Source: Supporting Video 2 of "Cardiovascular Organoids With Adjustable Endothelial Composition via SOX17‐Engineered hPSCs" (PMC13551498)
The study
The authors grow 3D cardiovascular organoids from a 2:1 mixture of unedited H9 human embryonic stem cells and H9 cells carrying a doxycycline-inducible SOX17 construct. The organoids are meant to contain cardiomyocytes, endothelial cells and epicardial cells. The authors then test how they respond to drugs and injury.

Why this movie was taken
It belongs to the doxorubicin (DXR, a chemotherapy drug) experiment. Organoids were exposed to DXR for 3 days, with the solution replaced daily; this recording is from the 5 μM condition, and a separate movie shows healthy organoids. Green is Fluo-4 AM, a calcium dye that brightens when calcium rises, imaged live in the FITC channel within 30 min after staining. There is a single panel, with black bars above and below the image. The paper does not say whether the rounded bodies in view are one organoid or several. No clock or scale bar is visible in the frames supplied, and the frame interval is not given.

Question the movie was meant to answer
After 5 μM DXR, does the calcium signal change over time, and if so where, how strongly and with what rhythm?

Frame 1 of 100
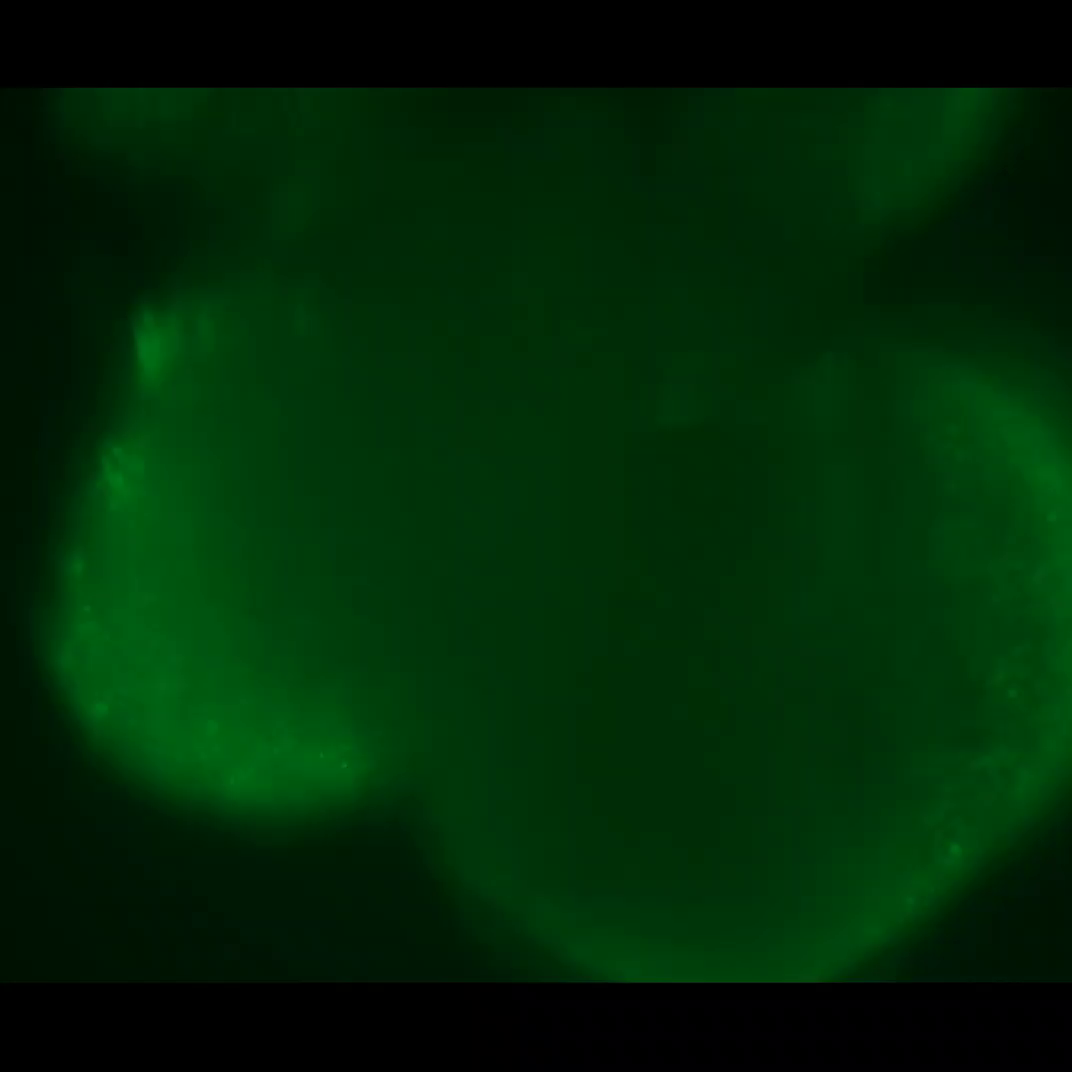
These rounded bodies are cardiovascular tissue grown from human stem cells, meant to combine cardiomyocytes with endothelial and epicardial cells. In a healthy cardiomyocyte, each action potential opens L-type calcium channels; the entering calcium triggers a larger release from the sarcoplasmic reticulum through ryanodine receptors, the myofilaments contract, and SERCA and the sodium-calcium exchanger then clear the calcium. Gap junctions spread the excitation, so coupled cells flash and twitch together. In other cardiac preparations, doxorubicin damages DNA through topoisomerase II, injures mitochondria and disturbs ryanodine receptor and SERCA function, which can weaken, slow or disorganise this cycle. The movie asks how much of it survives three days at 5 μM.

At this moment the Fluo-4 signal is modest and uneven: it is strongest in a broad outer band of the smaller lobe and along the rim of its larger neighbour, while the interiors stay dim. Poor dye penetration probably contributes, so a dim core need not mean low calcium or dead cells. A few small bright spots and patches at the margins could be calcium-loaded, injured cells or simply cells holding more dye. One frame cannot separate resting calcium from a transient, so whether this tissue still cycles calcium remains open.

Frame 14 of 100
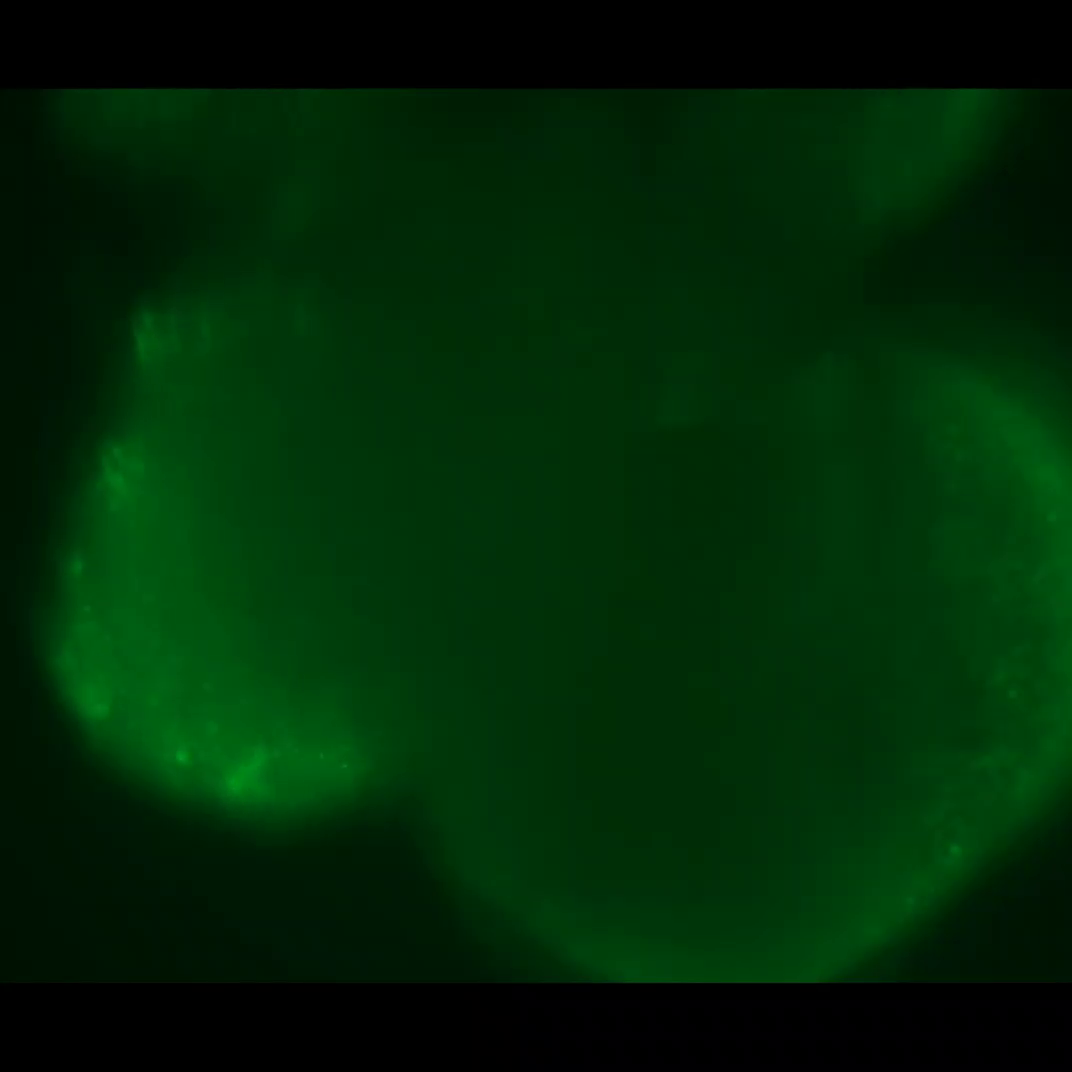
Cells along the smaller lobe's margin are raising their calcium in a loose local sequence, while the rest of the tissue stays near its resting level. A narrow strip of surface tissue brightens faintly from frame 5, a compact cell at its end from about 7, and beyond it an elongated, apparently branched cell or small cluster from 8, which peaks by 10 at roughly half above its resting signal. The elongated one then fades more slowly and is still raised now, while the compact cell is still near its peak and a patch farther along the margin, on the far side of the strip, lights up from 13. The fast rise and slower fall suggest a burst of calcium entry or store release followed by pumping back out; the compact cell's slower rise suggests that its release or clearance differs.

The bright patch at the top of this lobe's margin has meanwhile dimmed, so it was probably a decaying transient rather than fixed dye loading. The sequence could mean local signalling between neighbours, but no wave crosses the lobe, the larger neighbour is steady, and no twitch is visible. This scattered activity could be IP3-driven signalling in endothelial or epicardial cells, or release in poorly coupled cardiomyocytes; doxorubicin's contribution cannot be judged from this movie alone.

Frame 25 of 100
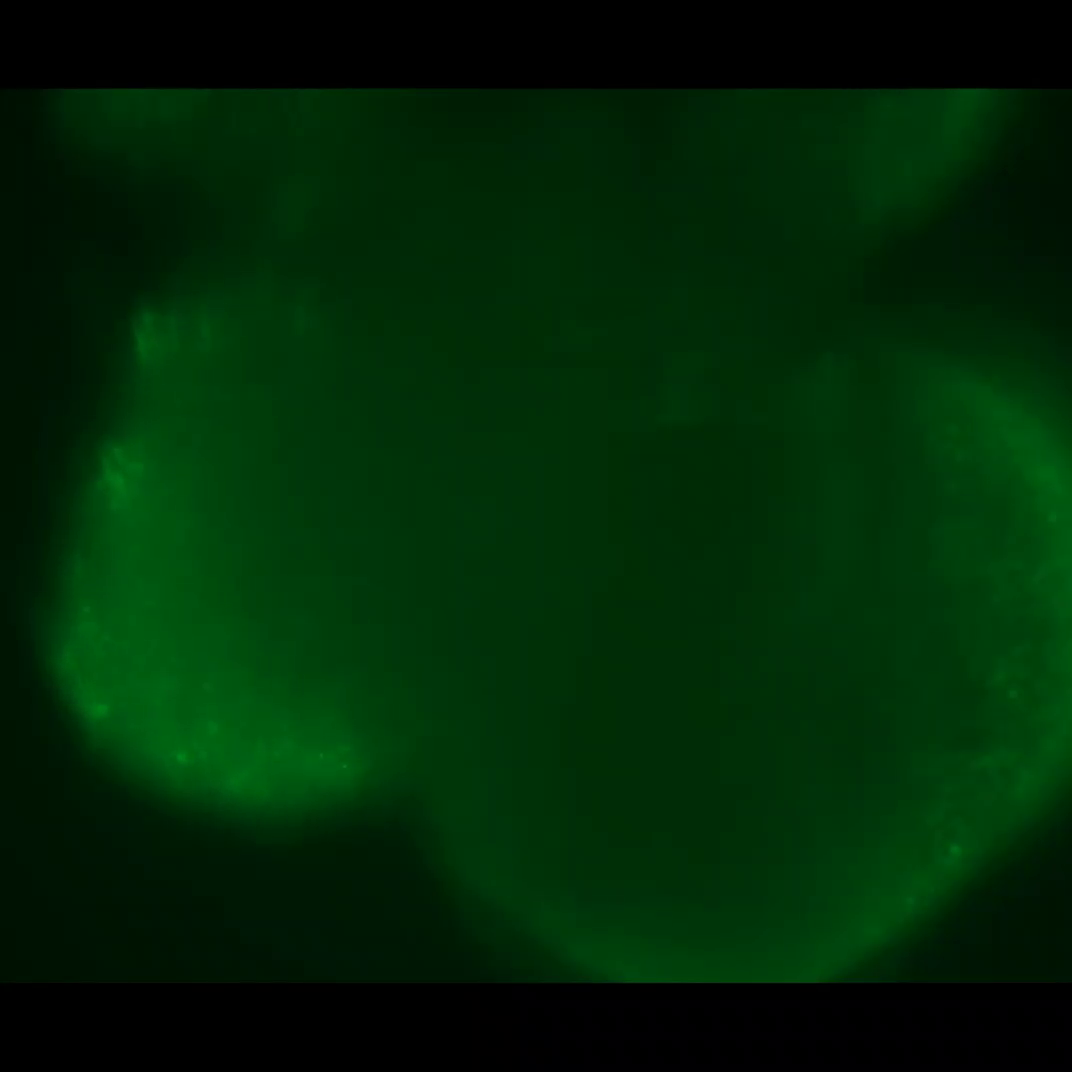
The cells that fired are now clearing their calcium, and the smaller lobe is settling toward rest. The elongated cell or cluster at the lower margin fades steadily until it barely stands out from its neighbours. The patch farther along that margin strengthens to about frames 17-18, then declines to a small residual spot, while a small cell higher on the edge fades away by about 23. Because the surrounding tissue nearly holds its brightness, bleaching or a focus shift is an unlikely cause. These cells probably still pump calcium into stores or out across the membrane, which argues against fixed calcium overload in them.

The compact cell beside the elongated one behaves differently: it holds a plateau until about frame 18 and has lost only about half of its rise by 25, well after its larger neighbour has recovered. Slower clearance or prolonged calcium entry would explain that, and its decline rules out fixed dye loading as the whole signal. Each decay runs on its own schedule, and neither of the two main responders fires again, so there is still no shared beat. The textured patch higher on the margin barely changes, so steady dye loading could explain it. The larger neighbour remains quiet.

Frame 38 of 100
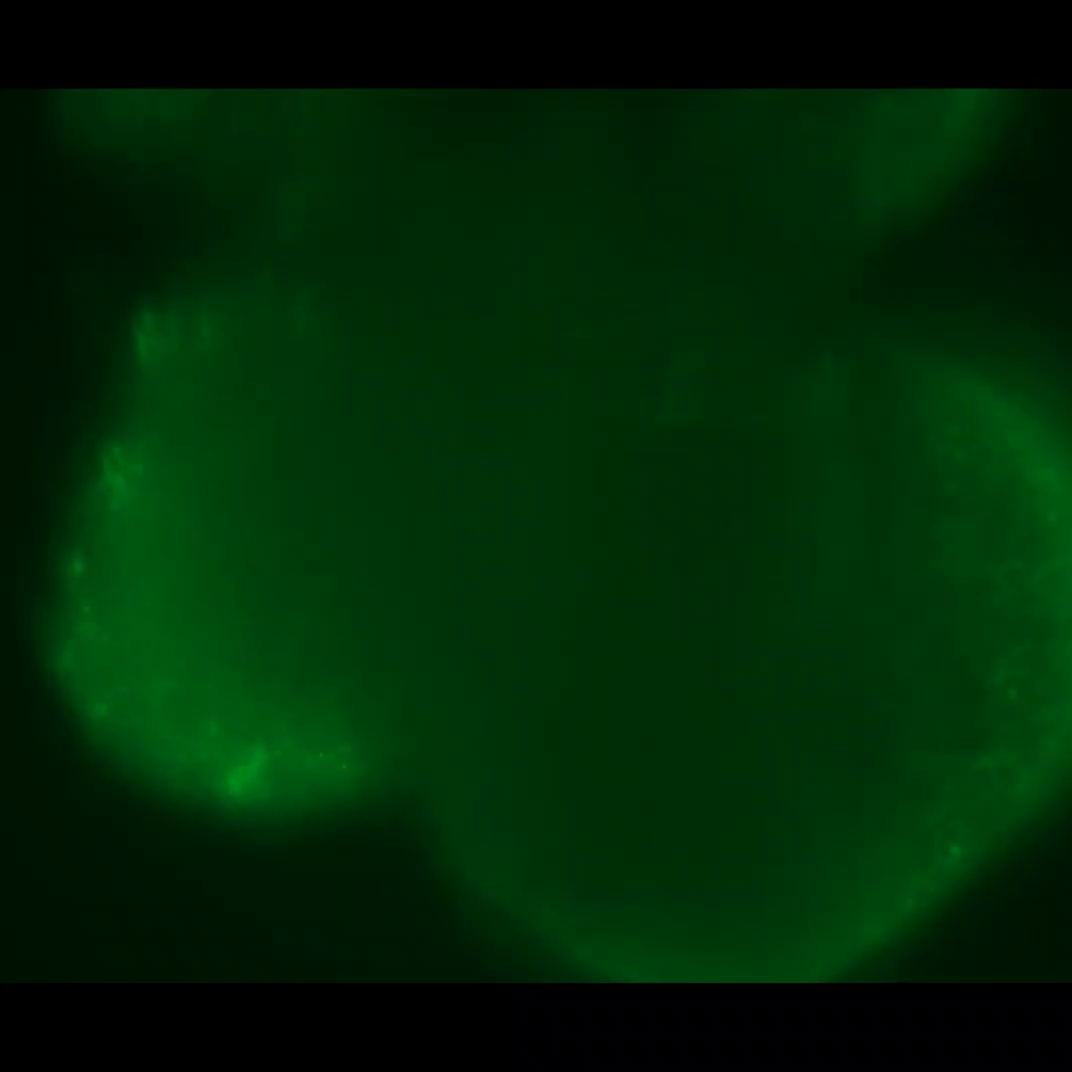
The elongated cell or small cluster at the smaller lobe's lower margin appears to have reloaded and fired a second time. It rests close to its neighbours' level through frame 31, rises steeply at 33-34, peaks at 35, and by 38 its wider end has lost about two-fifths of that rise. The wider end at the margin leads the inward extension by a fraction of a frame and clears first, so calcium may spread along it. Its first rise came about 25 frames earlier. Refilling of stores followed by renewed release, as in IP3-driven oscillations, would fit, as would slow spontaneous cardiomyocyte activity; in stem-cell-derived human cardiomyocytes both ryanodine-receptor and IP3-sensitive stores contribute to transients [PMC3069979]. Two events do not establish a rhythm.

Higher on the margin, the small cell that faded earlier brightens again from about frame 26 and remains raised, starting well before the elongated one, so the two do not share a beat. The compact cell returns to rest by about 35 and does not fire this time, so the elongated cell can fire without it. The larger neighbour still shows no clear transient.

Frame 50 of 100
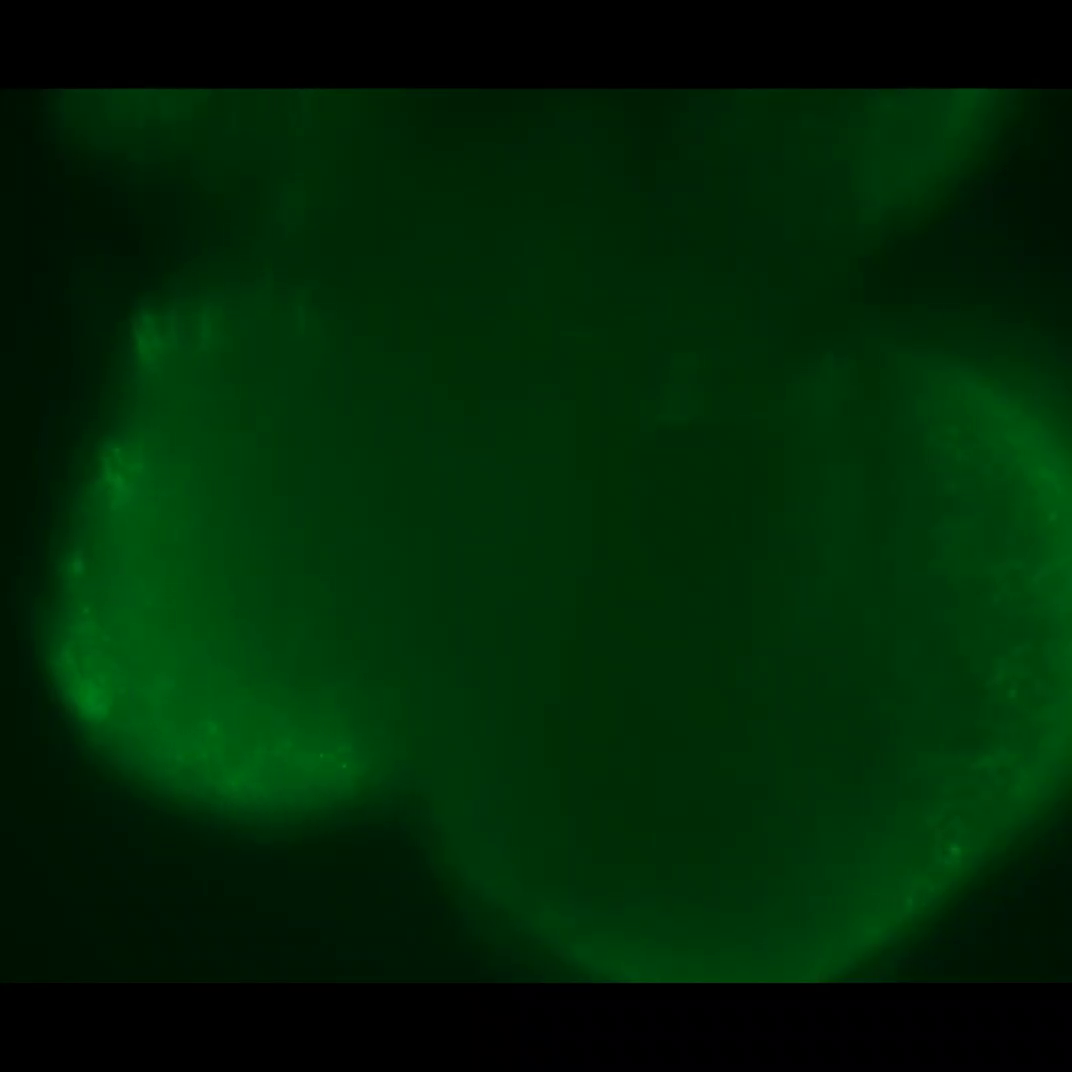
Separate surface sites on the smaller lobe are reloading and firing again, each on its own schedule. The elongated cell or cluster clears its second calcium rise, fading to near its neighbours' level by about frame 46. As it fades, a small area at the top of the margin, the site that was bright at the start, flares from frame 39, peaks at 41-42 and then declines. The patch farther along the lower margin lights up from about frame 45 and is still raised at 50, some 32 frames after its earlier rise, compared with about 25 between the elongated cell's two rises.

The lag between these two also lengthens, from roughly 5 frames to about 12, and the strip and compact cell between them stay dim. This weakens the idea of one pacemaker or a travelling wave, and fits independent local oscillators, probably store release and refilling. The small cell higher up fades only slowly, suggesting slower clearance or sustained entry. No twitch accompanies these rises, and the larger neighbour remains quiet.

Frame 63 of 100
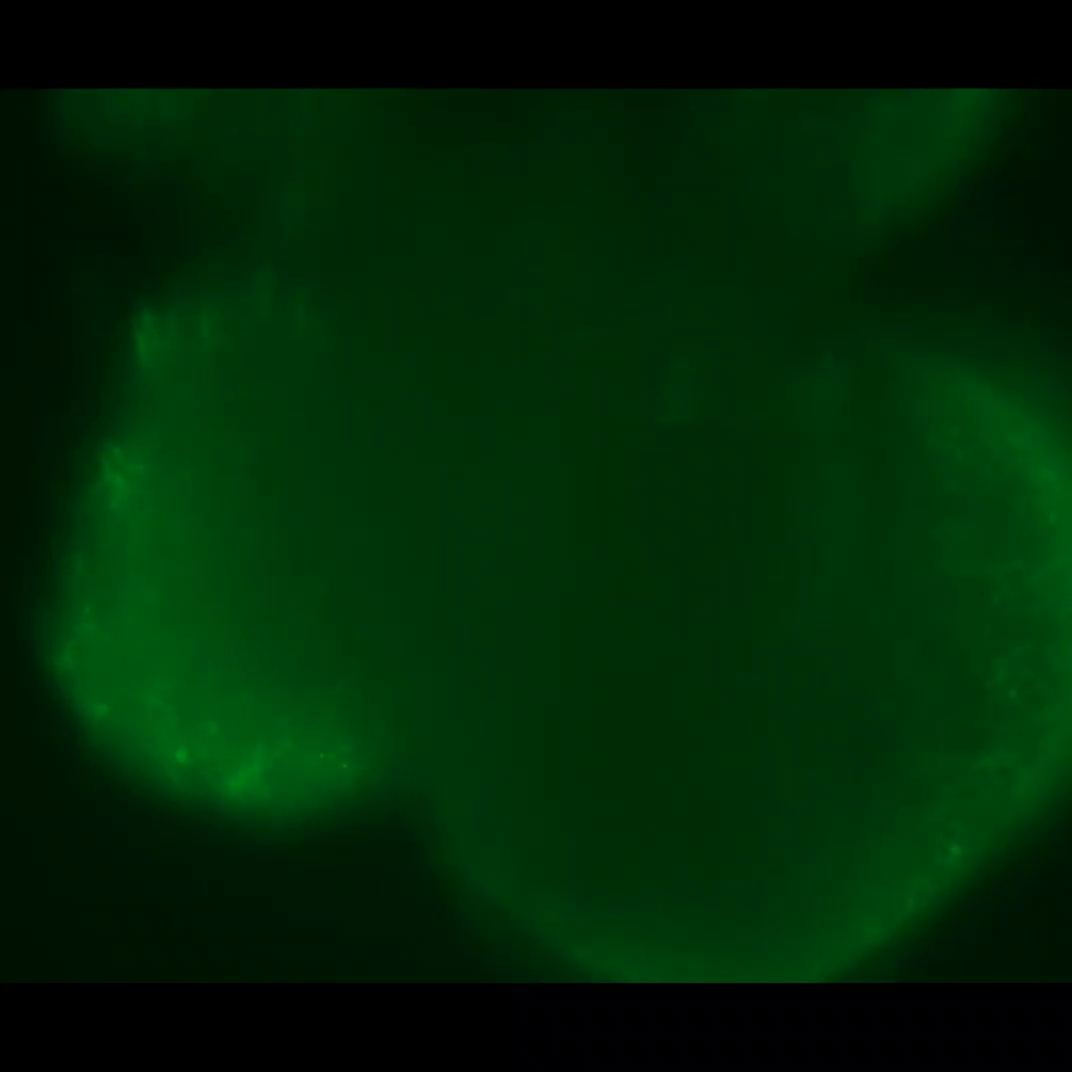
The elongated cell or small cluster has fired a third time, so it behaves as a repeating oscillator. It rests near its neighbours' level through frame 54, rises at 55-56, peaks at 57 and fades through 63. This comes about 22 frames after its second rise, against 25 for the gap before, and the rise is about as large relative to rest as before. The steep rise, slow fall and preserved strength suggest a cycle of store release, clearance and refilling, perhaps IP3-driven, though slow cardiomyocyte automaticity remains possible. Without the frame interval, the period cannot be given in seconds.

The compact cell beside it fires for the second time, returning by frame 52 and bright by 54, so it leads by about two frames. Its fading and return make it a calcium-responsive cell rather than fixed dye. About 45 frames separate its two rises, and it stayed silent through the elongated cell's second rise, so the two seem at most loosely coupled. The patch farther along the margin clears to a small residual spot, and the slow small cell higher up finally returns toward rest. The larger neighbour remains quiet.

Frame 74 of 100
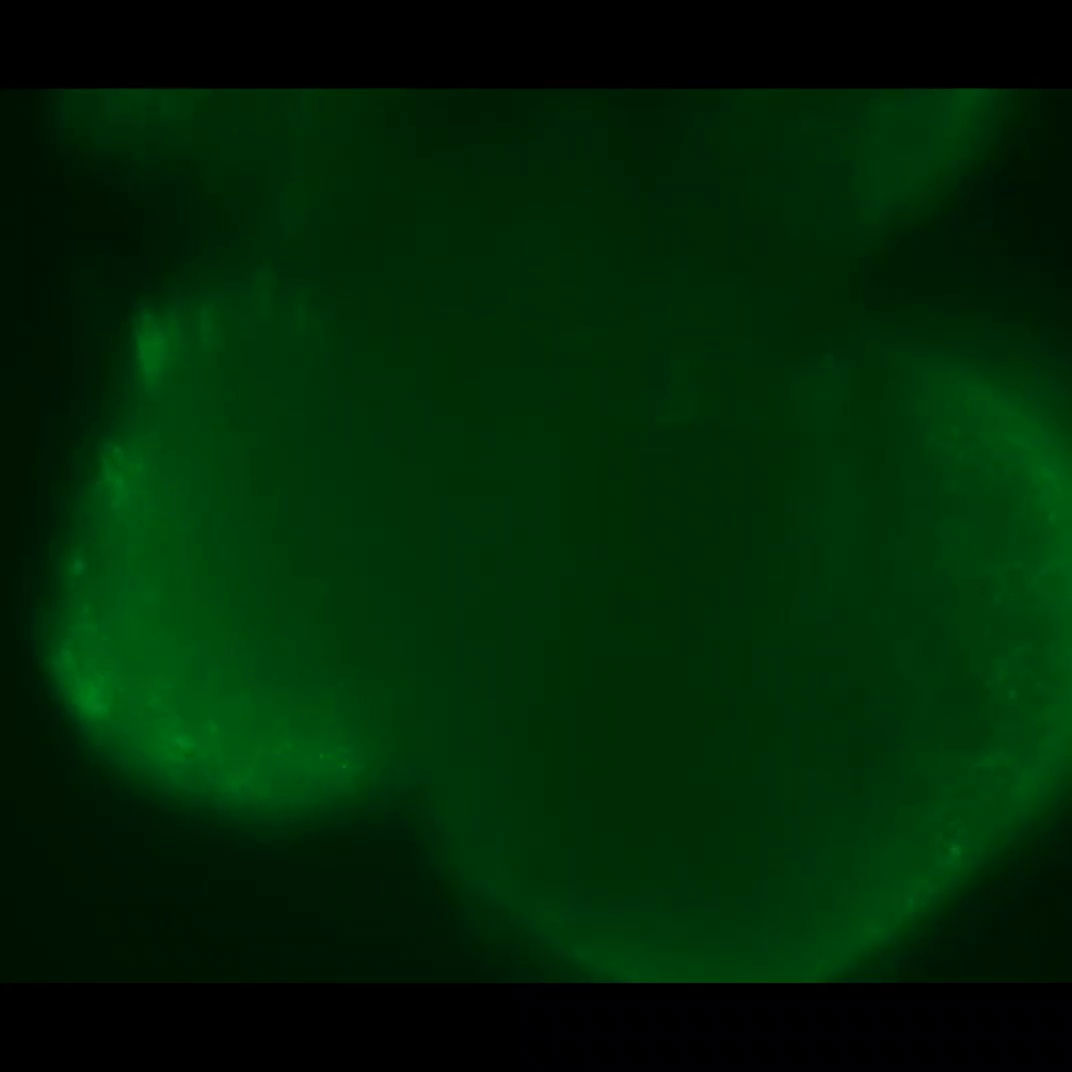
Several surface sites on the smaller lobe now raise their calcium within a few frames of each other, perhaps because oscillators with different periods have drifted into near-coincidence. The slow small cell on the outer margin brightens from about frame 68. The patch farther along the lower margin follows from 70, and the site at the top is clearly raised at 74. The gaps since their previous rises are roughly 42, 25 and 33 frames, and in the last round the top site preceded the patch.

The elongated cell and its compact neighbour clear their calcium by about frame 67-70. From about 71 the strip between the patch and the compact cell brightens, most strongly at a spot just inward of the compact cell, which itself stays dim; this is a separate cell or cluster. Because the strip follows the patch by one or two frames, a local signal along this margin, through gap junctions or ATP, is possible. The strip fired before the patch early in the movie, however, so there is no fixed direction, and the lobe's interior does not respond. No twitch is visible, and the larger neighbour remains quiet.

